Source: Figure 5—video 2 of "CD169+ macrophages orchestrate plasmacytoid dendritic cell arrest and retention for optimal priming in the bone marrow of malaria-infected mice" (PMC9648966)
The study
The authors use intravital two-photon microscopy of the tibial bone marrow in living, anaesthetised mice to follow plasmacytoid dendritic cells (pDCs) and CD169+ macrophages during blood-stage infection with the malaria parasite Plasmodium yoelii YM (Py YM), and test which sensing pathways matter.

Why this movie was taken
It tests the role of the sensor STING in the host. Sublethally irradiated mice received wild-type PTCRA-EGFP reporter marrow, so the EGFP-labelled pDCs have normal STING. Both panels are 36 h after infection. Printed labels give a wild-type host on the left and a Sting Gt/Gt host (no functional STING) on the right; the published caption gives the opposite sides, and the labels are followed here. Green: pDCs (EGFP). Red: CD169+ macrophages (injected anti-CD169-PE antibody). Yellow is signal in both colours and is not explained. Stacks generally spanned 50 µm in 5 µm steps. Each panel has its own clock (h:mm:ss), from 0 to about 18 min. Scale bar 50 µm.

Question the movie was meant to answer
How are pDCs distributed and how do they behave around CD169+ macrophages in infected marrow, and does this depend on STING in the host?

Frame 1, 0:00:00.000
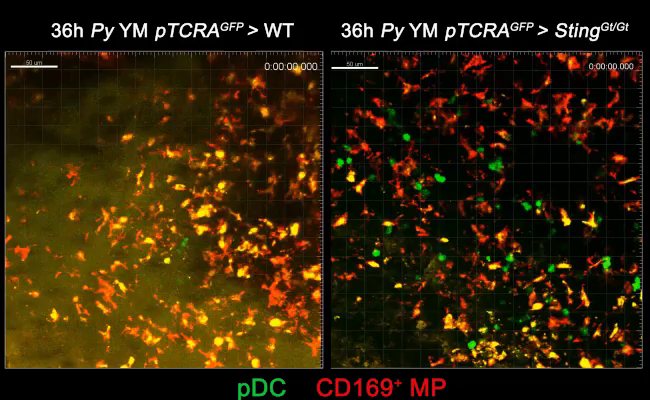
The tibial marrow holds a network of resident CD169+ macrophages with pDCs lodged in and beside it. In earlier work on this infection, macrophages sensed parasites through STING, the adaptor of the cytosolic DNA pathway, and primed pDCs, which use TLR7 and are the major early source of type I interferon; pDCs that had hopped through uninfected marrow arrested and clustered with macrophages by 36 h [PMC5085251]. In these chimeras the EGFP-labelled pDCs carry normal STING, so a difference between hosts would point to surviving host cells, probably including macrophages, although donor marrow may also have replaced some of those.

At 36 h the macrophages still form an irregular meshwork in both hosts, their branched anti-CD169-labelled bodies often within a cell length of one another. In the Sting Gt/Gt host, some 30 to 40 compact pDCs lie scattered through it, some beside macrophages, others in gaps. In the wild-type host only a few cells carry distinct EGFP signal, and most bright bodies carry both signals. These could be pDCs pressed against macrophages, overlap in depth, engulfed material, autofluorescence or spectral bleed-through; the diffuse haze there makes pDCs harder to count. This frame shows different apparent distributions but neither motility nor stable contact, and the caption's reversed sides keep the genotype assignment provisional.

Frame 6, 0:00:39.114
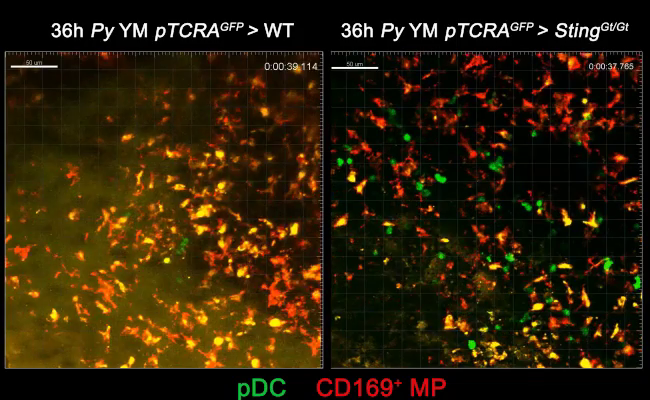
Most pDCs and macrophages keep their places over these first 38 to 39 seconds. In the Sting Gt/Gt host, nearly all rounded pDCs stay in the same gaps or beside the same macrophages, and the few distinct EGFP-positive cells in the wild-type host also stay put. One pDC may be an exception: an EGFP body lying against a branched macrophage fades by 19 s, and at 38 s a small EGFP body shows about 8 µm away, toward a cluster of pDCs. That could be one cell crawling partly out of view, or two cells. A slow leukocyte might cover only a few micrometres in this time, so arrest cannot yet be told from slow movement.

The abrupt changes are in the Sting Gt/Gt marrow. By 19 s, macrophages in one part of the meshwork dim together; by 38 s they are back, brighter than before, while in the opposite part a pDC and several neighbouring macrophages fade together and the area of distinct macrophages falls to about half. The field also slips sideways by about half a micrometre at that step. Loss on one side with gain on the other is what tissue tilting through the imaged depth would give, so these changes should not be counted as death, departure or recruitment.

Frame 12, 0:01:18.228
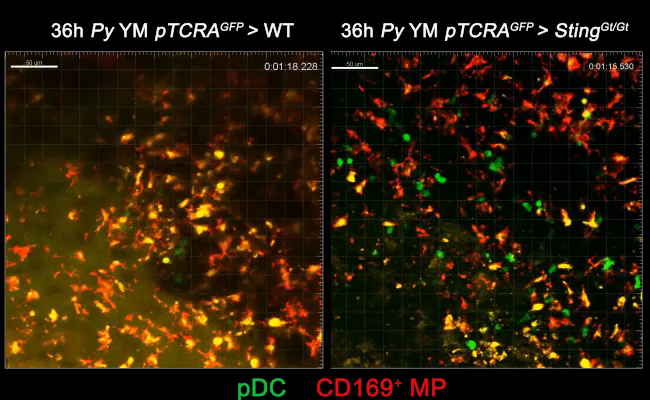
The pDCs that can be followed hold their positions in both hosts, now over about 76 to 78 s. In the Sting Gt/Gt marrow, rounded pDCs stay in the same gaps or beside the same macrophages, and in the wild-type host the small EGFP-positive group keeps its place. A cell crawling straight at about 10 µm/min would have moved roughly a cell diameter by now, so sustained fast migration looks unlikely for these cells; slow crawling or back-and-forth wandering remains possible.

The abrupt change is in the wild-type marrow, after about 59 s. Within one roughly 20-s interval, many macrophages and dual-signal bodies beside the pDC group dim or disappear, a large branched macrophage loses much of its visible body, and the diffuse haze clears locally, while cells outside that region stay put. Such a joint loss probably reflects a local depth shift or tissue deformation rather than macrophage death. The faint pDCs there look clearer partly because the haze has gone, not because they were recruited.

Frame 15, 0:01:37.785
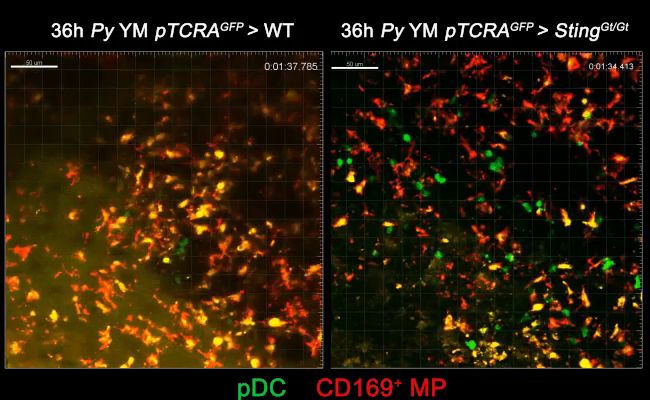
The pDCs stay parked among the macrophages in both hosts, now for about 95 s or more. In the wild-type host, the small EGFP-positive group and the bright dual-signal cell beside it keep their spacing. In the Sting Gt/Gt host, the rounded pDCs remain in the same gaps or next to the same macrophages, with changes limited to slight differences in outline and brightness. Such changes could be membrane ruffling or small depth shifts, and no cell clearly makes or breaks a contact.

In the wild-type marrow, some macrophage and dual-signal bodies become visible again beside the pDC group, in the zone that had dimmed, including around the large branched macrophage. Cells that had died would not reappear in place within 20 s, so this partial return strengthens the view that the tissue had moved or deformed in depth. The difference in pDC abundance between these fields persists, but stillness over this short time does not show that STING controls pDC movement.

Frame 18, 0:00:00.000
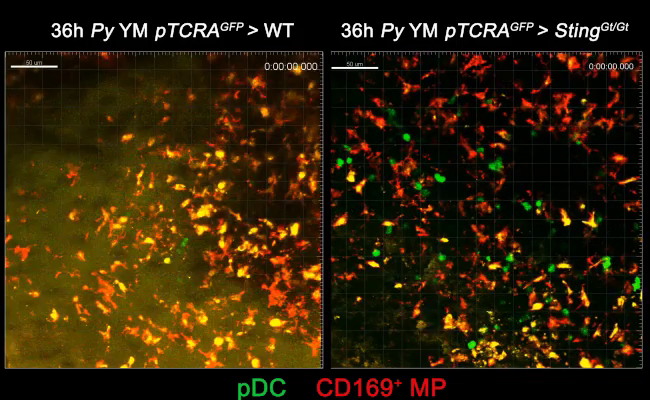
The marrow has not changed abruptly here: both clocks return to zero, so playback has gone back to the start of the recording. The macrophages that seem to return beside the wild-type pDC group, and the haze spreading over it again, are the starting state rather than recovery or recruitment. The same goes for the pDC that reappears in the Sting Gt/Gt meshwork.

Set against the last time point, this frame does give the net result of about 95 s. In both hosts, almost all pDCs that can be matched sit in the same gaps or beside the same macrophages, displaced by much less than a cell diameter. That fits pDCs that are paused or confined, perhaps held by adhesion to macrophages or stroma. The likely exception is in the Sting Gt/Gt host: the EGFP body that starts against a branched macrophage lies about 9 µm away, rounded and off that macrophage, by the end. If this is one cell, it has let go and crawled about a cell diameter toward a nearby pDC cluster. The Sting Gt/Gt field already had more distinct pDCs at the start, so that difference did not arise during imaging.

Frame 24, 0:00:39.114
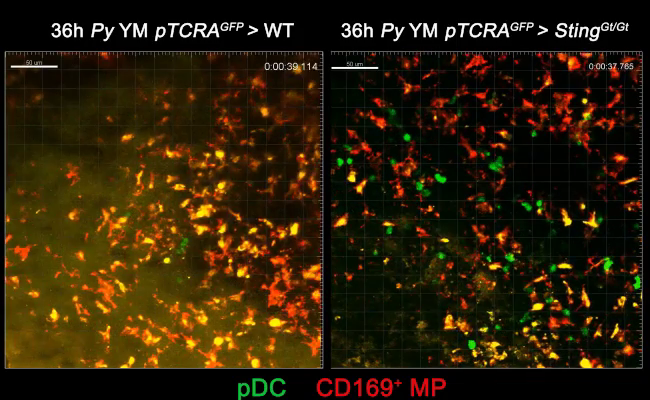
The pDCs and macrophages are repeating the interval already described at this clock time, because playback has looped. It is therefore not a second observation of stillness or of the abrupt change in the Sting Gt/Gt marrow.

The replay does sharpen how that change reads. Between about 19 and 38 s the affected pDC does not crawl off: a small, faint EGFP remnant stays where its body was, while the dual-signal cell beside it and nearby macrophages are lost. Not far away, a pDC abutting another dual-signal cell keeps its place, and a speckled dual-signal patch comes into view. A cell clipped to a small remnant alongside newly visible material fits a local shift in depth, probably from tissue movement, better than death or departure. The loss of that pair therefore cannot be scored as a broken contact, and its biological stability remains unknown.

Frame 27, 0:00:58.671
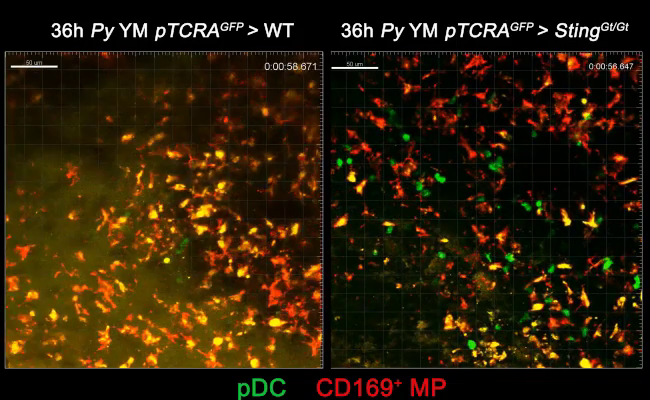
The wild-type marrow was probably already tilting or deforming before the abrupt loss noted after about 59 s. In this replayed interval, several macrophage and dual-signal bodies brighten or come into view together at one edge of the field, away from the pDC group, while macrophages on the pDC group's other side begin to dim. Neighbouring macrophages keep their places and branched outlines. Macrophages are unlikely to arrive as a group within 20 s, and no cell can be seen travelling there, so this is probably material entering the imaged depth on one side and leaving it on the other, not recruitment or a rise in CD169.

The brighter pDC of the small wild-type group loses nearly half its signal in this step, whereas the dimmer body touching it and the compact dual-signal cell beside them do not. The two EGFP bodies may therefore be separate cells at slightly different depths, and the weaker signal need not mean reporter loss. In the Sting Gt/Gt host, the pDCs hold their positions among the macrophages, with only small changes in outline and brightness. Because this is a replay, it adds no new evidence about how long pDCs remain still or whether host STING matters.

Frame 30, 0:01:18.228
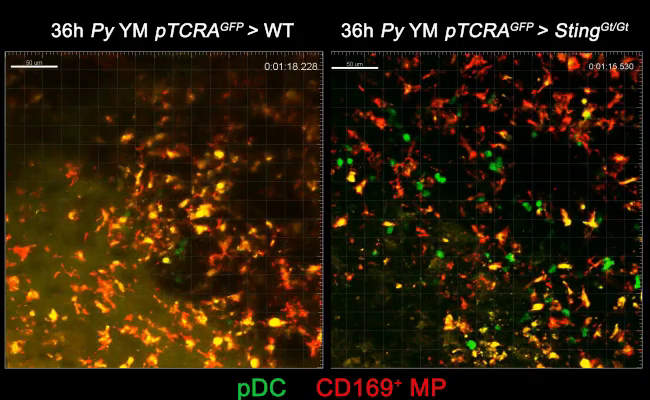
The macrophages and pDCs are replaying the joint loss already described after about 59 s, so this is not a second event or independent evidence of pDC stillness.

The replay does bear on the unexplained dual signal. Beside the wild-type pDC group, compact dual-signal bodies lie against or over a branched macrophage that carries mainly anti-CD169 signal. The compact bodies vanish within 20 s, together with about half of the haze, while the branched macrophage stays and its outline becomes clear. A macrophage is unlikely to digest engulfed EGFP or shed several bound cells that fast, so these bodies probably sat at another depth and only appeared joined to it. Proximity in these views therefore overstates contact. Other dual-signal bodies persist, including the compact one beside the pDC group, and their identity remains open.

In the Sting Gt/Gt host, most pDCs that can be matched keep their places, despite modest local changes among the macrophages.

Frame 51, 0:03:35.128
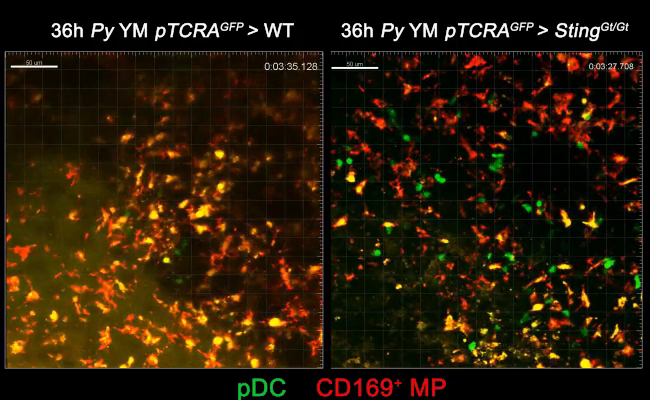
One pDC in the Sting Gt/Gt marrow crawls while its neighbours stay parked, and because playback has passed the replayed stretch this is new evidence. The small EGFP body that had rounded up just off a branched macrophage leaves its place, stretches to about 12 µm and covers about 9 µm in just under 2 min, roughly 5 µm/min, until it caps a pDC cluster at the edge of the macrophage-poor gap. It can be followed at every time point, and macrophages on either side stay still, so tissue movement does not explain it. pDCs can therefore still migrate in this infected marrow, here probably toward other pDCs. Most others remain beside the same macrophages or in the same gaps, which favours adhesion or confinement, though no tether is visible.

In the wild-type marrow, nearby macrophages and the brighter pDC of the small group brighten, stay visible for over a minute, then fade together by the end; its dimmer partner and the compact dual-signal cell persist. Shared, reversible fading fits tissue shifts in depth better than changing EGFP or CD169 expression. No pDC there visibly moves, but with so few cells this says little about host STING.

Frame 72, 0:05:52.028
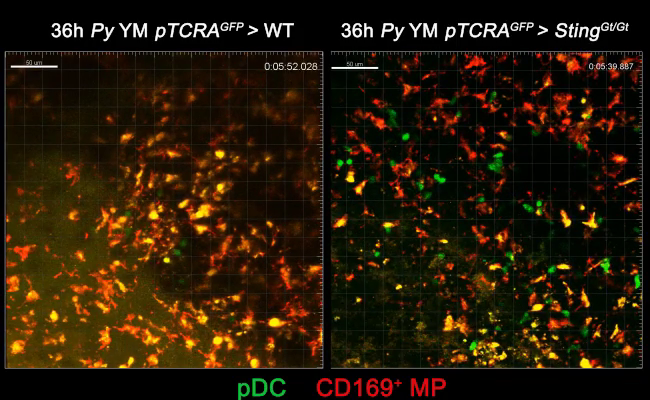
The pDC that crawled to the cluster in the Sting Gt/Gt marrow now stops there. It stays within about 2 µm of where it met the other pDCs for more than 2 min, so its arrival looks like capture or adhesion rather than passing traffic. Other pDCs show life without leaving: one that lay rounded below a macrophage elongates along the macrophage's edge from about 4 min, as if spreading on it, and a faint one arches out thin extensions. Most matched pDCs keep their gaps or macrophage neighbours over 5.7 min, when steady crawling at even 2 µm/min would have carried a cell roughly its own diameter.

The pDC lost early in this meshwork waxes and wanes in place, and the elongated dual-signal cell beside it, lost at the same time, comes back into view. Such paired recovery fits shifting depth better than death or loss of EGFP. In the wild-type marrow, the macrophages barely change, the pDC pair stays beside the compact dual-signal cell, and a third EGFP body becomes distinct in the darker pocket nearby. The 5:52 view also flashes up early, out of clock order, so those jumps are not biological reversals.

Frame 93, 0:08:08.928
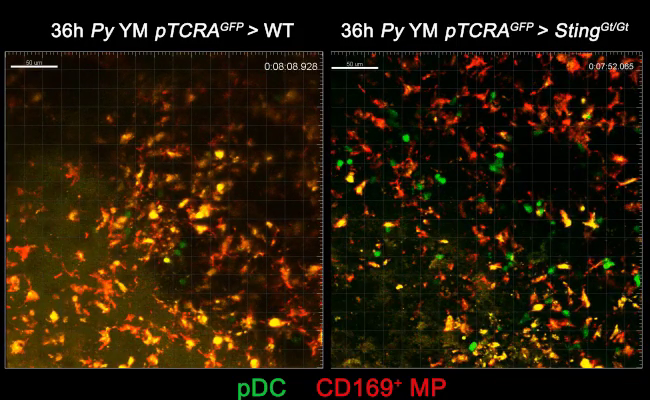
The pDCs stay confined, so residence now extends to about 8 min in both hosts. In uninfected marrow filmed for the same study, the most mobile tenth of pDC tracks cover at least about 12 µm in 3 min in wild-type mice and 5 to 8 µm in Sting Gt/Gt mice. Here the corresponding values over the recording are about 3 µm in the Sting Gt/Gt host and 5 µm for the few wild-type-host cells. That matches the pDC arrest reported earlier for this infection [PMC5085251], and means that most pDCs are held rather than caught between steps.

In the Sting Gt/Gt marrow, the pDC that joined the cluster stays on it, rounded, for the whole interval. A dim pDC that had faded earlier regains a bright, compact body in place beside the same macrophage fragments, which favours changing depth over death or reporter loss. In the wild-type marrow, the brighter pDC of the pair and the third one below nearly disappear at about 6:50; the third is back within 20 s and the brighter one by 7:49, both in place, so this too is probably depth. Retention is visible in both hosts, with no evident STING-dependent difference in motility.

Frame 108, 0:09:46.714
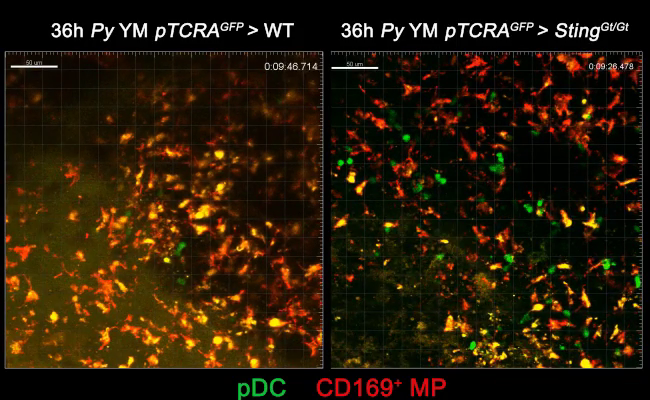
The wild-type marrow starts to settle back toward the depth it had at the start, and the pDC pair brightens with it. From about 8:48 macrophages beyond the pair reappear together, including a ring-shaped dual-signal one, and over the same minute the brighter pDC gains most of its signal. The pair then reads as one lobed body about 15 µm long, as it did early in the recording, so this is more likely two touching pDCs seen more fully than one cell extending or two cells drawing together. A rise in EGFP expression would be unlikely this fast.

In the Sting Gt/Gt host, the pDC that had capped the cluster begins to move again: its rounded body lengthens from about 6 to 9 µm near the end, with its leading end running down the side of the other pDCs. This looks like crawling along neighbours rather than leaving them. Elsewhere, a pDC shrinks in place together with the dual-signal cell beside it, so death cannot be inferred.

Most other pDCs keep their neighbours in both hosts, extending their residence beyond 9 min. Retention and slow movement within a cluster seem compatible, still without a clear STING-dependent difference.

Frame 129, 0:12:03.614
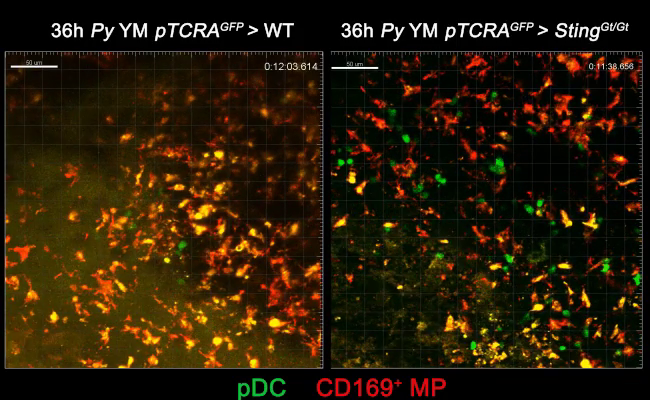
A pDC in the Sting Gt/Gt host completes its entry into a pDC cluster. The cell that had capped the cluster stretches to about 10 µm or more, slides down along its neighbours by about 7 µm in under 2 min, close to 4 µm/min, and shortens into a compact mass with them. Its path can be followed throughout and nearby macrophages do not move with it, so this is active crawling, not a change of depth. In other work, adhesion between TLR7-triggered pDCs through the integrin CD11a/CD18 raises their interferon output [PMC5693993]; whether that happens here is not visible.

In the wild-type host, the macrophages lost at about 1:18 continue to return, among them the large branched one, and haze thickens again over the pocket beside the pDCs. The upper pDC of the pair brightens a little while its partner and the third pDC fade in place. Opposite changes in neighbours fit two or more cells at different depths, rather than one extended pDC rounding up.

Other matched pDCs keep their neighbours for nearly 12 min, with net displacement mostly below a cell diameter. Arrest is therefore common in both hosts, but not complete in the Sting Gt/Gt one.

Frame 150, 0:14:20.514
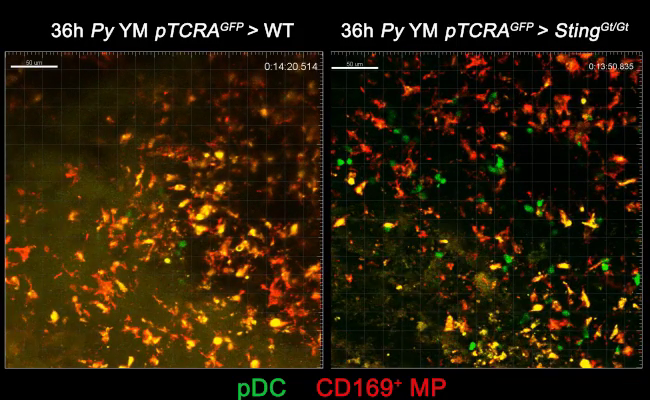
The pDCs remain mostly confined in both hosts for about 14 min, average directed progress now being well under 1 µm/min for those that can be matched. In the Sting Gt/Gt marrow, the pDC that crawled into the cluster stays there, a brighter lobe still distinguishable beside dimmer partners, so these cells have packed together rather than merged. Not far away, a small EGFP body brightens in the gap between a dim, process-bearing pDC and a round one; it shows no path into the gap, so it could be a pDC rising into view or the tip of a neighbour's process. A pDC under a dual-signal macrophage keeps its place, but its visible part has thinned to well under half its starting signal, so it may be sliding out of the imaged depth.

Speckled dual-signal material grows more extensive in the same marrow. Earlier work reported antibody-labelled debris and loss of macrophages at this stage [PMC5085251], so cell fragments are a fair guess, though autofluorescence would look similar.

In the wild-type marrow, the returning macrophages settle near their starting appearance by about 13 min. One pDC stays clear beside its dual-signal neighbour, while its partner is nearly lost in place. Retention still shows no evident dependence on host STING.

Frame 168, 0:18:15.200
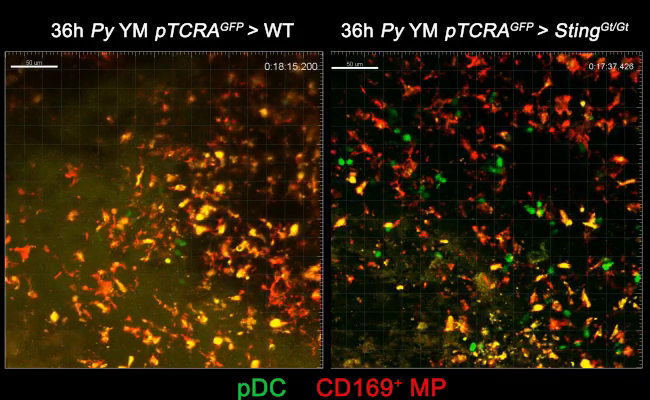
Two neighbouring pDCs in the Sting Gt/Gt marrow become joined by a thin process. At 14:28 on that panel's clock, the small EGFP body in the gap is drawn into a bright strand that reaches the round pDC across about 10 µm, and the strand is still there at 15:06. By 17:18 the two are separate again, both within about 2 µm of their old places. One pDC probably probed or briefly held the other; the clock jumps from 15:06 to 17:18, so the separation itself is not seen, and which cell made the strand is unclear.

Most pDCs end where they began. In the Sting Gt/Gt field, 28 can be matched almost throughout, with a median net shift of about 3 µm and none above 6 µm over 17.6 min. The pDC that joined the cluster is still in it, and the repeatedly fading one is bright again in place. In the wild-type marrow, the pair reads as two faint bodies once more, the brighter one having dimmed as the other regained some signal, which favours two touching cells.

Arrest with local probing and occasional clustering describes the Sting Gt/Gt host best. With so few pDCs in the wild-type field and one field per host, host STING dependence remains unproven.

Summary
In this infected marrow, branched, resident CD169+ macrophages form a meshwork in which most pDCs are arrested. In earlier work, these macrophages sensed parasites through STING and primed pDCs, the major early source of type I interferon [PMC5085251]; neither signal is visible here. At 0:00 the Sting Gt/Gt field already held 30 to 40 distinct pDCs, beside macrophages or in gaps, whereas the wild-type field held few. In the Sting Gt/Gt field, 28 pDCs matched almost throughout shifted by about 3 µm (median) over 17.6 min, probably held by adhesion or confinement. Arrest was not complete: one pDC crawled about 9 µm at 5 µm/min to a pDC cluster by 3:27, paused on it for over 5 min, then slid about 7 µm down its side and packed in by 11:19. Another pair was joined by a thin process from 14:28 to at least 15:06 (panel clock), then separate again. Macrophages also faded in groups, as in wild-type marrow by 1:18, and largely returned there between about 8:48 and 13:00, which points to tissue shifting in depth rather than death or migration. The wild-type pDC pair brightened and dimmed with these shifts and is best read as two touching cells.

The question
The movie answers this partly for distribution and behaviour, but not for STING dependence. Most traceable pDCs stay beside macrophages or in nearby gaps from 0:00 to the end in both hosts. In uninfected marrow filmed for the same study, the most mobile tenth of pDC tracks cover at least about 12 µm (wild-type) or 5 to 8 µm (Sting Gt/Gt) in 3 min; here the values are about 5 and 3 µm, so arrest accompanies infection and does not visibly require host STING. Infected germline Sting Gt/Gt marrow in a companion movie shows the same low mobility. Distinct pDCs are more numerous in the Sting Gt/Gt field, and companion movies also show them sparse in infected wild-type and abundant in infected Sting Gt/Gt marrow, which supports the printed labels over the caption. But haze and dual signal obscure pDCs in the wild-type field, and with few cells and one field per host, neither abundance nor clustering can be attributed to genotype here. Proximity does not establish contact or signalling.

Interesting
- In the Sting Gt/Gt host, the pDC that left a macrophage and joined a pDC cluster suggests that clusters grow by active crawling, not only by arrest in place. Adhesion between pDCs raises interferon output in other systems [PMC5693993]. Confidence is high that the cell moved after 0:38, moderate that it began against the macrophage, and low for any effect on signalling. Three-dimensional tracking with an interferon reporter, with and without integrin blockade, would test this.
- In the same host, speckled dual-signal material spreads where macrophages were lost from view at 0:38, roughly doubling in area by 17:37. Earlier work reported antibody-labelled debris and macrophage loss in this infection [PMC5085251], so it could be fragments of dying macrophages; autofluorescence, parasite pigment or another depth would look similar. Confidence in the spread is moderate, in its source low. A death dye, spectral imaging and unlabelled infected controls would separate these.
- Many macrophage-shaped bodies carry both signals. Some might contain engulfed pDC material, but such bodies are also common in uninfected wild-type marrow from the same study, and at 1:18 several compact ones vanish while the branched macrophage they overlay stays, favouring bleed-through, autofluorescence or overlap. Confidence in uptake is low. EGFP-negative chimeras and single-colour controls would test it.

